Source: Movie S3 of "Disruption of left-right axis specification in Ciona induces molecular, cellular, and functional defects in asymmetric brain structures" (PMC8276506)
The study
The authors study left-right asymmetry in the nervous system of the swimming tadpole larva of the tunicate Ciona robusta. They remove the chorion (the egg membrane) early or late in development, then examine larval brain anatomy, gene expression and swimming behaviour.

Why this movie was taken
It accompanies the discussion of how touch-sensitive epidermal sensory neurons might influence swimming. A larva is touched with a pipet tip in the area of the posterior apical trunk epidermal neurons (pATENs), glutamatergic sensory cells that project to the motor ganglion. It is an ordinary colour movie with no fluorescent marker, in a single panel with no labels, clock or scale bar. It shows 32 s of behaviour played in real time (289 frames, so about 0.11 s per frame). The larva's exact age, its chorion treatment and the viewing direction are not stated for this movie; the paper's larval behaviour assays were done at 25 h post-fertilization.

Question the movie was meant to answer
What does the larva do when it is touched in this area, and if it moves, what path and direction does it take?

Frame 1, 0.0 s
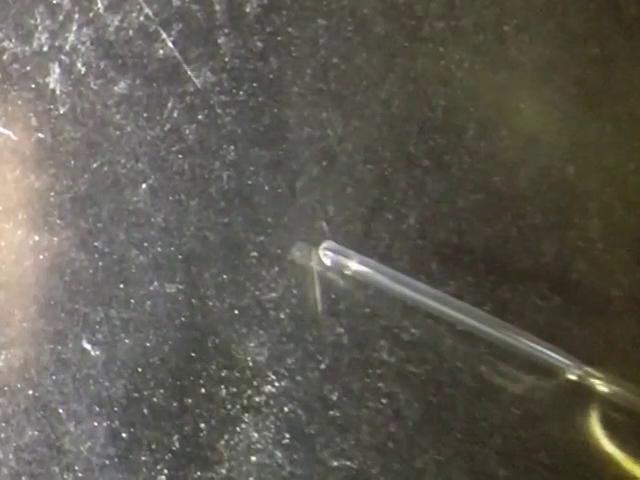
The animal is a *Ciona* tadpole larva, a small chordate swimmer with a trunk that houses the brain vesicle and motor ganglion and a tail driven by muscle bands on either side of a stiff notochord. Motor ganglion circuits excite cholinergic motor neurons, and alternating left and right contractions send bends along the tail. The four pATENs, in the dorsal trunk epidermis, contact ascending interneurons of the dorsal motor ganglion, whose main targets are relay cells in the posterior brain; touching this area with a fine probe evokes swimming (PMC13509005). The path from skin to muscle is therefore probably a loop through the brain rather than a short reflex. Because the nervous system differs between left and right, an evoked bout might turn the larva consistently.

The larva is probably the thin, straight line that runs away from the pipet tip, mostly tail, with its trunk end at or under the glass. The faint round body beside the tip is about as wide as the pipet itself, too wide for a trunk on so thin a tail, and may be an image of the pipet mouth. The straight tail, with no bend or motion blur, suggests quiet muscles, though one frame cannot prove rest. Contact and its exact site cannot be seen.

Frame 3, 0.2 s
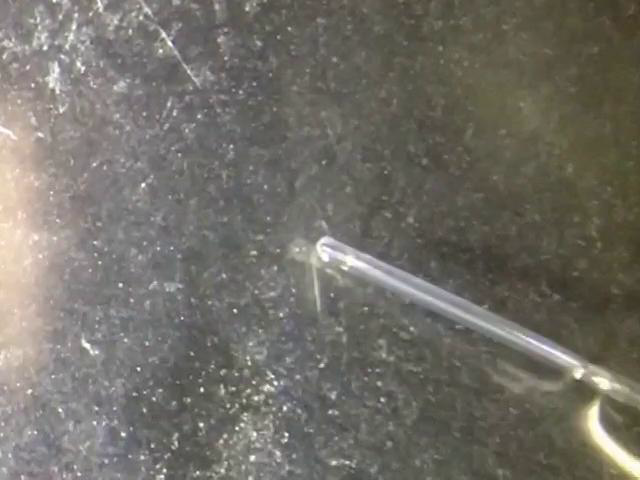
The larva stays at rest. Its tail remains straight and sharp across 0.2 s, so the motor ganglion is not driving visible swimming. Intact tethered *Ciona* larvae beat the tail about 12 times per second on each side (PMC2822779), so a bout here should have blurred the tail or caught it in different bends. Repeated sharp, straight views therefore strengthen the earlier reading of quiet muscles.

The pipet tip shifts very slightly, and the tail is not visibly pushed, so firm contact is still unproven. The tip may lie at a different depth from the animal, or touch it too weakly or away from the pATENs to bring motor neurons to threshold. A sensory-to-motor delay is also possible, especially if the signal must pass through brain relays. The absence of movement cannot yet be read as failure to respond.

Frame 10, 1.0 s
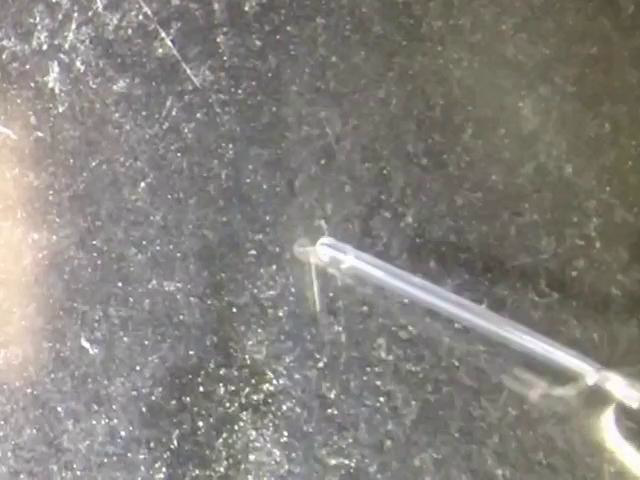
The larva stays quiet for about another 0.8 s: its tail remains straight at the same angle and does not advance or turn. A brief flick could fall between frames, but sustained swimming would have carried the animal away, so the motor ganglion is probably not driving a bout.

The pipet tip moves a little away and back, and the pale round body moves with it each time while the tail stays put. That body therefore belongs to the pipet, probably as a reflected or refracted image of its mouth, and the larva's real trunk must lie at the near end of the thin line, beside or beneath the tip. A delay this long fits poorly with strong excitation of the pATENs. More likely the effective touch has not yet happened, because the tip is only close by or pressing too gently. A temporarily unresponsive larva is also possible. This stretch serves best as a resting baseline: the tip's nearness alone has not set off swimming.

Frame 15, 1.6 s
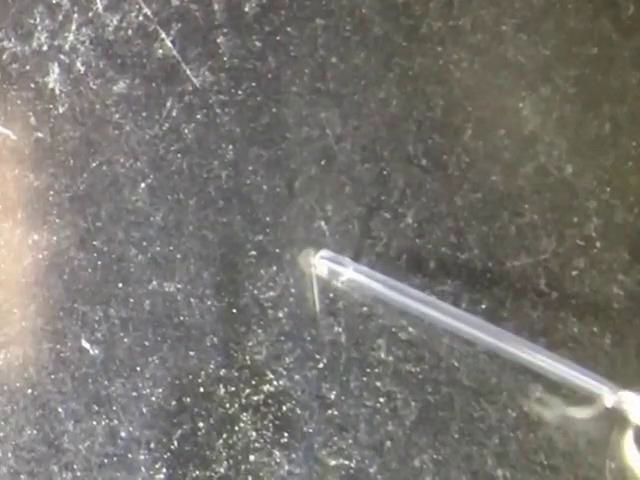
The larva still does not swim. Its tail stays straight and sharp at the same angle, and its far end hardly moves, so the motor ganglion is probably not yet driving the tail muscles.

The stimulus has changed, though. The pipet tip slides a short way tailward and now overlaps the near end of the larva, where the trunk and the trunk-tail junction should lie. The pale round body shifts with the tip, as expected of an image of the glass. The larva itself is not displaced, so the tip is either passing above it or touching it too gently to push it. If contact has begun, it is probably too weak, or slightly off the pATENs, to trigger a bout.

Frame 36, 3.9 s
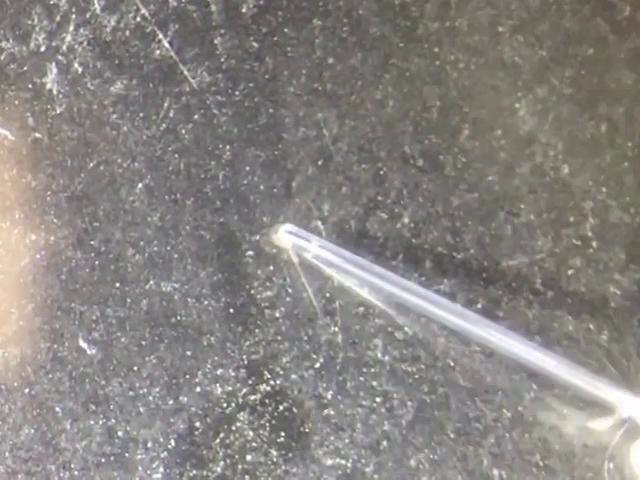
The pipet now moves the larva, the first good evidence of contact, yet no escape bout follows over these 2.3 s. From about 3.4 s the tip travels away from the tail, and the near end of the line is carried sideways with it while the far end stays put, so the body pivots by about 15°. This slow swing follows the tool and stays perfectly straight, so it is passive, unlike the rapid alternating bends of swimming.

The visible line also becomes roughly half again as long, because the pipet uncovers its near part, which is slightly thicker than the rest and is probably the trunk. The tip is therefore at the trunk, the general region that carries the pATENs, although the dorsal side and the exact point cannot be seen. Being displaced without swimming suggests that this slow push has not yet brought the touch-to-motor pathway to threshold, or that the response is delayed.

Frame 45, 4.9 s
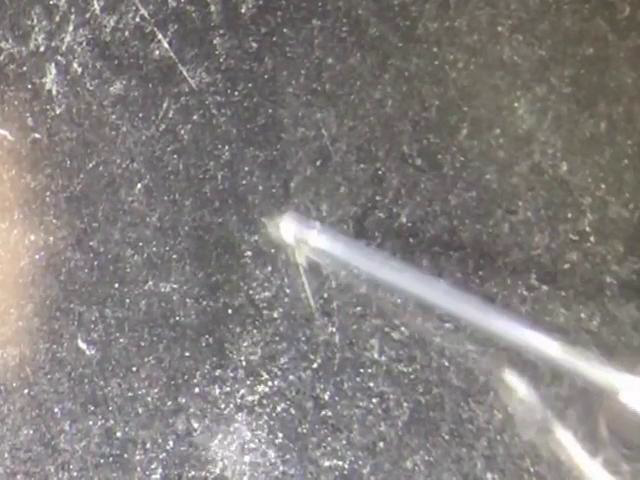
The larva still shows no swimming bout while the pipet works at its trunk. Its tail stays nearly straight, with its far end almost fixed, for another second, so the motor ganglion is not driving sustained left-right bending.

The pipet holds the trunk end displaced until about 4.7 s, then sweeps abruptly and begins to draw back. During that stroke the larva swings part of the way back toward its earlier angle, by about 10°, as though the glass had released it. The body stays sharp while the shaft blurs, so it is a separate object rather than a reflection. Its near end, just below the shaft, looks thicker and probably is the trunk.

This stroke is the quickest and strongest stimulus so far and may be the effective touch. Whether it reaches the pATENs cannot be seen, and both the direct push and the water it moves could excite other trunk sensory neurons.

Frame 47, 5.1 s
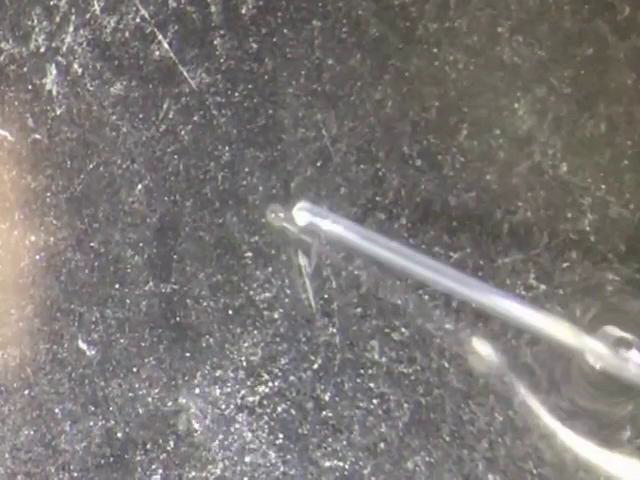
The larva is now uncovered and still straight. As the pipet tip draws back, the whole animal appears as one thin line with a slightly thicker, brighter trunk at the end nearest the glass and a tapering tail beyond it, the slender outline expected of a *Ciona* larva. Its tail end has not moved, so the muscles still look quiet about 0.2 to 0.3 s after the quick stroke.

A faint, kinked strand runs from the pipet's round image past the tip and down beside the trunk. It shifts as the pipet shifts, so it is probably a reflection in the glass or a strand stuck to the tip, not the tail. No bend can therefore be assigned to the muscles yet. If the stroke excited the pATENs, the response is still on its way.

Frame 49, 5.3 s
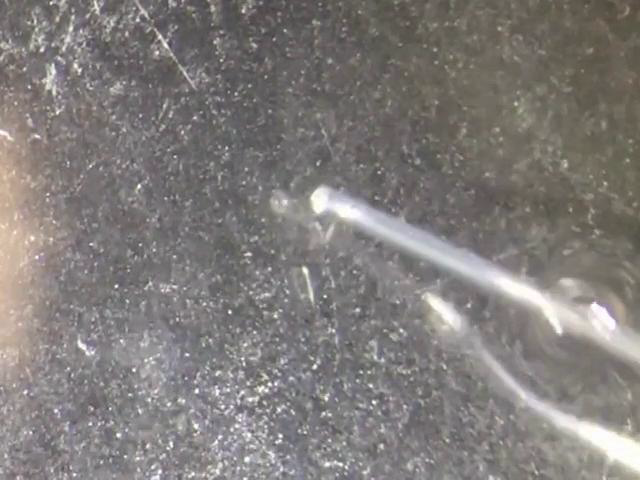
The larva makes what is probably its first active movement. Within about 0.1 s its visible outline shrinks to roughly 60% of its length, and the trunk end first smears, then reappears as a short, bright, slightly bulbous tip. Both ends draw in, the trunk end more, while background specks beside the animal keep their places, so water ripples alone explain this poorly.

A stiff notochord prevents real shortening, so the body has probably flexed or tilted out of the plane of view. The pipet is by now clear of the body and withdrawing. The change comes about 0.3 to 0.5 s after the quick stroke, a delay that fits a response relayed through neurons better than a push. It is not yet swimming: the animal stays where it was. The small V beside the tip moves off with the pipet and is not part of the larva. Neither pATEN contact nor a turning side can be assigned.

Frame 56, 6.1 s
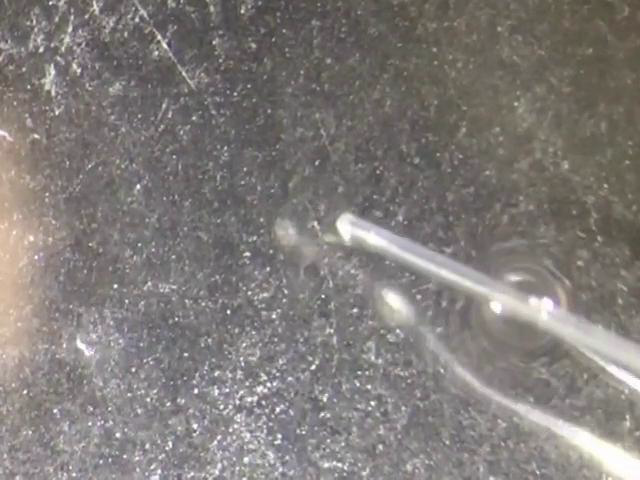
The larva starts to swim. Its body takes a shallow S-bend at 5.4 s, folds almost double at 5.6 s, opens into a hook, and at 5.8 s shows a bright trunk with a deeply S-curved tail. A different bend at each view, in a body that was straight for five seconds, is what alternating contractions of the two tail muscle bands would produce, so the motor ganglion is now driving a bout. It begins within about half a second to a second of the pipet's quick stroke.

From 5.9 s the outline blurs and the animal advances trunk first, by more than half its body length by 6.1 s, as expected of thrust from a beating tail. The pipet is well clear and scarcely moves during the first bends, so drag does not explain them. The larva passes beside the pale round image of the pipet mouth, where the two are hard to separate. The timing makes touch the probable trigger, although the neurons involved are not visible.

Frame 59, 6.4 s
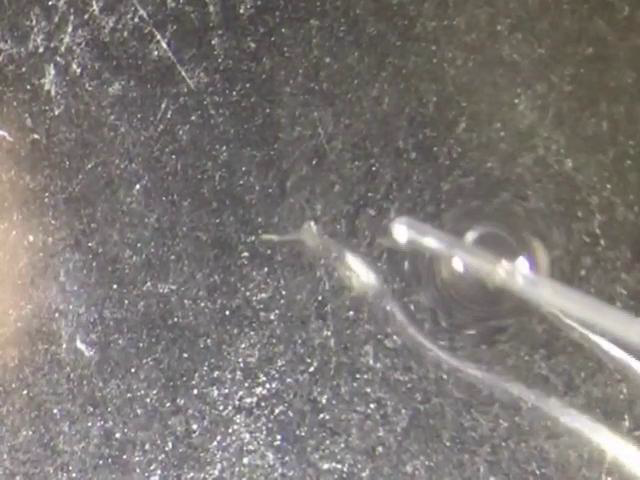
The larva is beating its tail hard and turning. Its outline is one broad smear at 6.2 s and a star of several projections at 6.3 s, as expected when several tail positions fall within one exposure. At 6.4 s it sharpens into a bright, slender trunk end with a thin tail behind it. The trunk points away from the pipet and the tail trails toward the withdrawing tip, so the larva is heading away from the probe.

Compared with 5.8 s, its heading has swung about a quarter turn anticlockwise in this view in 0.6 s, and its trunk has moved on by more than half a body length. The pipet is moving the other way, so drag cannot explain this path. Turning so early suggests stronger or longer contractions on one side, but the bends are undersampled and no dorsal landmark shows whether this is the larva's left or right. Input from the pATENs could have started the bout, although the movie does not show it.

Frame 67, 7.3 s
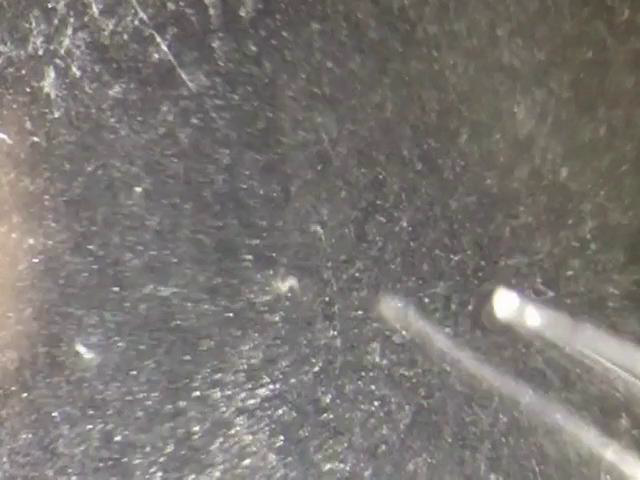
The larva curves on under its own power instead of fleeing straight, its motor ganglion driving repeated tail contractions. Between 6.6 and 7.2 s its outline changes from a blur to an arched body and then to a straight rod with the bright trunk end in front. Its heading swings through about another quarter turn, anticlockwise in this view as before. The trunk has travelled about one body length since 6.4 s, along a curve and not along the path of the retreating pipet, so drag explains it poorly.

The two quarter turns in the same sense, one after the other, point to unequal left and right bending, but without a clear dorsal side I cannot call it left or right. By 7.3 s the animal is a compact, bent patch, probably caught in a strong tail flexion, although ripples from the pipet leaving the water distort this view. Touch probably triggered the bout; pATEN involvement remains an inference.

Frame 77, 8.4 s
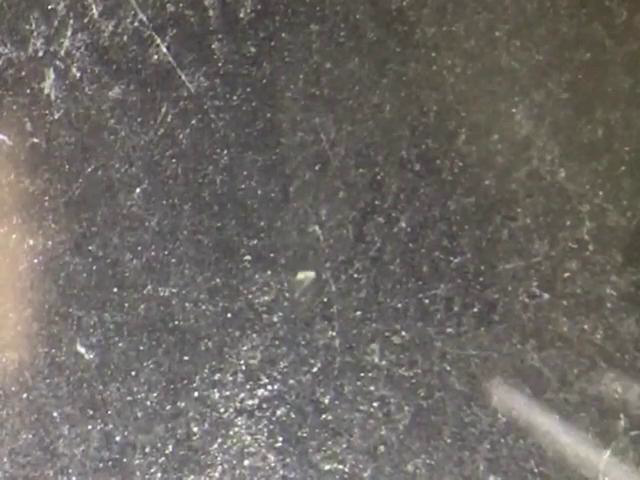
The larva keeps swimming after the touch has ended, but it now turns almost on the spot. At 7.4 to 7.7 s its bright trunk end leads a faint tail, and its heading has again swung anticlockwise. The body then becomes a short, bright rod, less than half as long as at rest, that folds and opens from view to view while drifting only a fraction of a body length. By 8.4 s it is a bright bar with a faint tail smear on the side it has turned away from, roughly another quarter turn anticlockwise in this view.

Turning with so little travel fits tail contractions that are stronger or longer on one side, so motor ganglion output outlasts the touch and is probably unequal left to right. The short outline suggests a body tilted steeply toward or away from the viewer, or a strongly curled tail. Residual water swirl could contribute. Without a dorsal landmark, the turn cannot be assigned to the larva's left or right.

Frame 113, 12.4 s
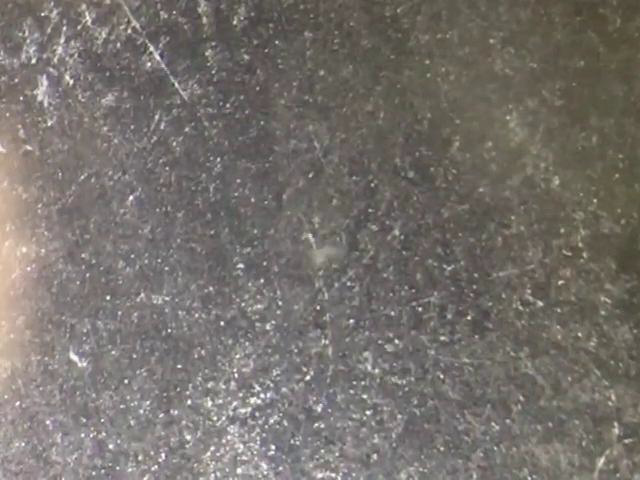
The larva rotates steadily for another 3.5 s, so its motor ganglion is probably sustaining a bout that long outlasts the touch. From 8.6 to 12.0 s the rod-like body turns smoothly anticlockwise in this view through one full revolution, about 110° per second, while its centre moves no more than about a third of a body length. The pipet has left the view by about 9.2 s and the rate does not fall, so leftover swirl is not the cause. In several views a thicker end with a faint tail opposite shows that this is the body turning round, not just a flickering outline.

The rod stays less than half the resting length, so the larva is probably tilted steeply, perhaps nosing against a surface, where one-sided thrust becomes rotation. Brief touch input could have started activity that motor circuits then maintain, though neither can be seen here.

At about 12.1 s this pattern breaks: the body becomes a faint, thrashing smear and by 12.4 s has begun to move off sideways, perhaps levelling out or changing depth. Its heading shifts too fast here to follow the turning sense.

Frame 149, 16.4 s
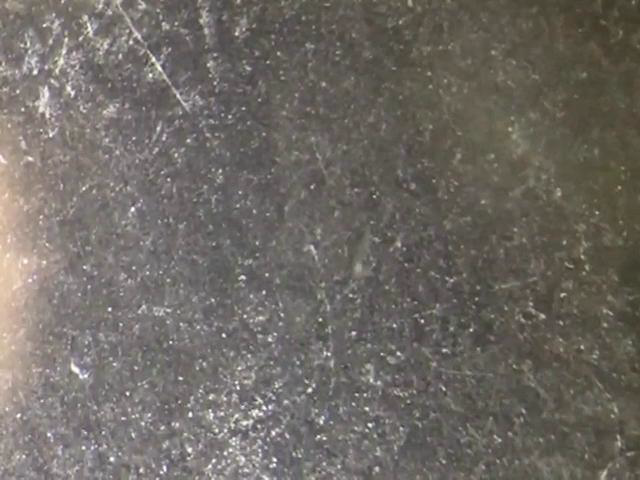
The larva now swims forward, so its motor ganglion is driving propulsion as well as turning at least ten seconds after the touch. From 12.6 to about 13.5 s it travels a little over one body length on a nearly straight path, its brighter end leading and a waving tail behind. It then curves into a loop and by 16.4 s has come back close to where it was at 13 s. The loop is anticlockwise in this view, little more than one resting body length across, and the heading changes by about 100° per second without extra, faster turns.

The body looks longer and fainter than during the rotation before, as if it had levelled out or moved to another depth. Freed from pivoting, the same one-sided bias would bend the path into a circle. The turning rate is close to that of the pivoting phase, which supports a persistent bias, probably from stronger or longer contractions on the inner side. Uneven motor output could cause this, but so could a bent tail. Without a dorsal landmark, it cannot be called the larva's left or right.

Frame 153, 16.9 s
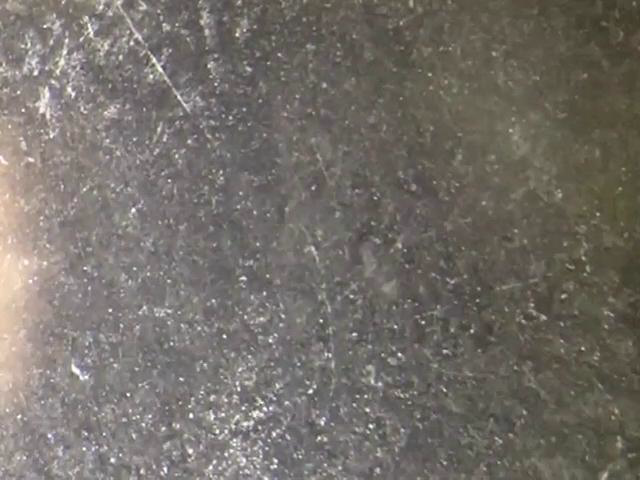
The larva continues along the curve, its motor ganglion still driving the tail at an unchanged pace. Over 0.5 s it advances about a third to a half of its resting length and its heading turns by about 50°, anticlockwise as before, the same speed and turning rate as in the loop just completed. That supports a lasting turning bias, though this arc is too short to count as another circuit.

Its outline changes at every view because the tail is caught at different points of its beat: the brighter trunk leads, and the fainter tail behind it lies now to one side, now to the other, sometimes with a gap where it crosses out of focus. At about nine frames per second successive beats cannot be followed, so the strength of left and right bends cannot be compared. Rolling about the long axis, reported for some other ascidian larvae, could add to the changes and would hide the dorsal side.

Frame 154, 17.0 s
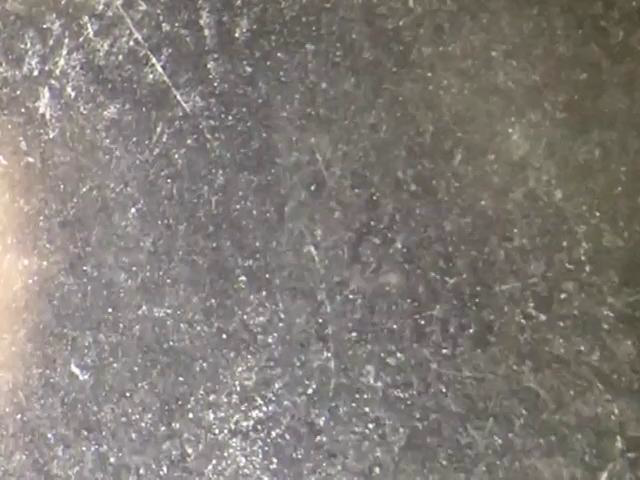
The larva's tail is caught in mid-beat. In about 0.1 s the line joining the bright trunk to the faint tail turns from oblique to nearly crosswise, roughly 50° anticlockwise in this view. Taken alone this looks like a swing of the whole body, but the line between trunk and tail had already been rocking by similar amounts, in both senses, in the frames just before, while the animal kept moving along its curve. The step is therefore better read as one tail stroke within forward swimming, as expected if the motor ganglion is still alternating left and right contractions.

A single stroke says little about a side bias, because the next beat could carry the tail back. Rolling or a change of depth could also alter these faint outlines, and the larva's own left or right remains unknown.

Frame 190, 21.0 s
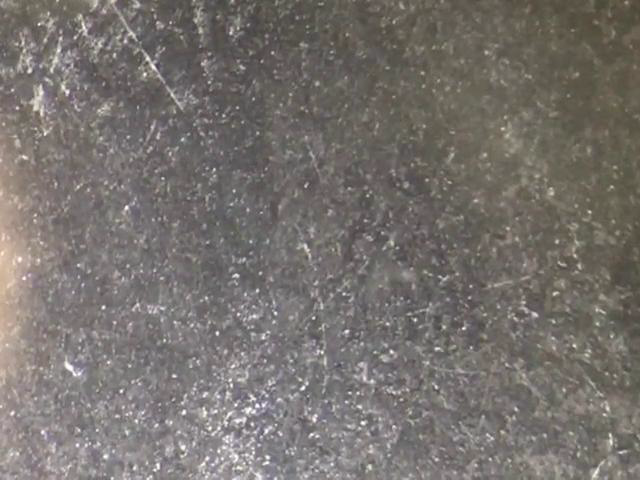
The larva completes a second slow loop, so its motor ganglion is probably still driving an asymmetric bout more than ten seconds after the pipet left. Its body leaves its 17.0 s position, curves round through 18.3 and 19.7 s, and by 21.0 s has passed its starting point, in the same anticlockwise sense in this view. This loop, like the earlier one, takes three to four seconds and spans little more than one resting body length. Speed and turning rate, about 100° per second, stay nearly constant throughout.

Two similar loops in one direction point to a stable bias in the strength or duration of tail contractions. They also make continual rolling less likely, since rolling would carry a one-sided bend around the body axis and open the circle into a helix. A fixed tail bend, or swimming close to a surface, could still produce such circles. The larva is too faint to show a dorsal side, so its left or right remains unassigned.

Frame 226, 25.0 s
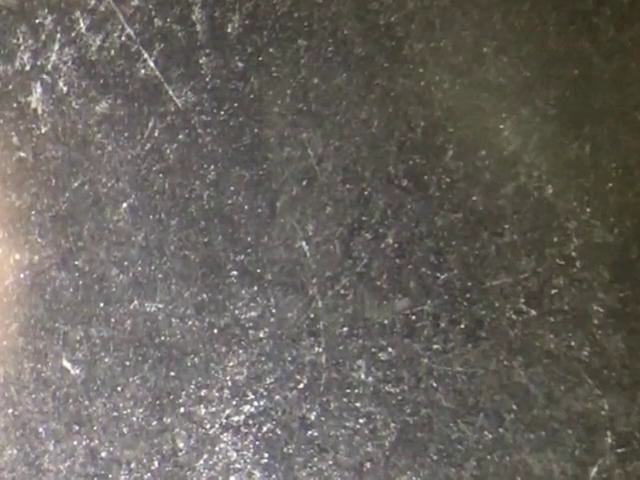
The larva swims a third loop in the same anticlockwise sense, so its motor ganglion is still sustaining the bout almost 20 s after the probable touch. The loop is wider than the first two, about one and a half resting body lengths across, and it does not quite close: at 25.0 s the larva passes about half a body length outside its 21.0 s position. Turning slows from about 100° to 75° per second midway and to about half of that by the end, while forward speed rises by roughly half.

The gradual opening favours a bias in nearly every tail cycle that is now weakening, over occasional one-sided flicks. In other work on *Ciona*, glycinergic transmission keeps left and right contractions alternating (PMC2822779); slightly stronger motor drive on one side could leave that alternation intact yet bend the path, and a smaller difference would bend it less. A permanent tail curve could also bend the path, with swimming speed changing the radius. Without a swim before the touch for comparison, the bias may be the larva's habitual one rather than something pATEN input imposed.

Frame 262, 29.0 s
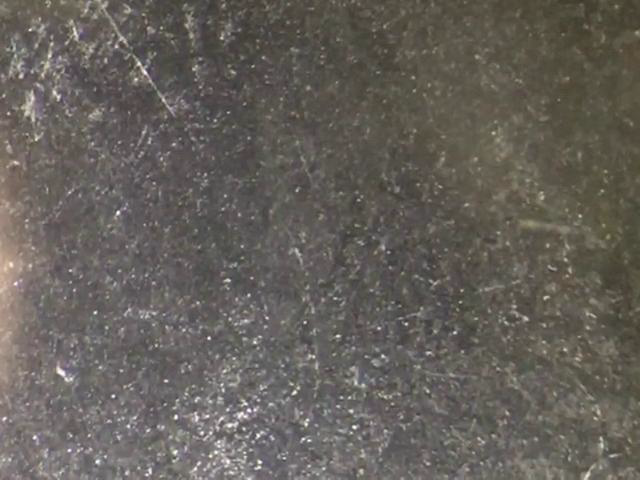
The larva breaks out of its circles, turns once more, and stops. Between 25.0 and about 27.0 s it swims nearly straight for roughly two and a half resting body lengths, the fastest stretch of the bout. It then swings anticlockwise, from heading outward to heading back, in little more than a second while slowing. By about 28.5 s the bright trunk no longer advances, and the tail, still curved at 28.2 s, has straightened out behind it. From then to 29.0 s the outline is sharp and the same in every view, so tail beating has probably ended.

The motor ganglion therefore drives the tail with a side bias whose strength varies within one bout, nearly absent in the straight run and strong again just before the stop. A fixed tail bend alone fits this less well, unless swimming speed, body tilt or a nearby surface altered the path. The preserved turning sense still cannot be assigned to the larva's left or right.

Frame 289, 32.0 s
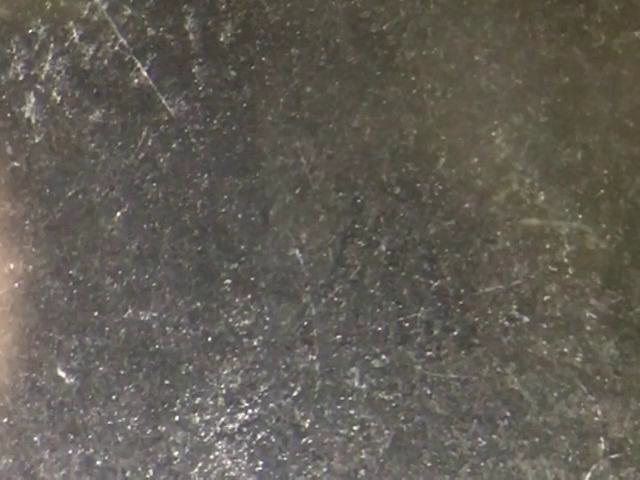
The larva stays still: its motor ganglion has ended the bout, about 23 s after tail beating began. For three seconds its trunk keeps its place and heading, and its body outline no longer changes from view to view as it did during fast beating.

Nothing visible touched the larva as it stopped, which suggests the motor circuit shut itself down, though fatigue or sticking to a surface is possible. The far part of the tail now seems gently curved toward the inner side of the earlier loops, perhaps from residual muscle tone on that side or a slight built-in bend, which keeps a fixed bend among the explanations for the circling.

The touch was thus followed by a long, self-terminating bout: about two tight anticlockwise turns near the touch site, three wider anticlockwise loops, a straighter run and a partial turn, all judged in this view. pATEN involvement and the larva's own turning side remain unproven.

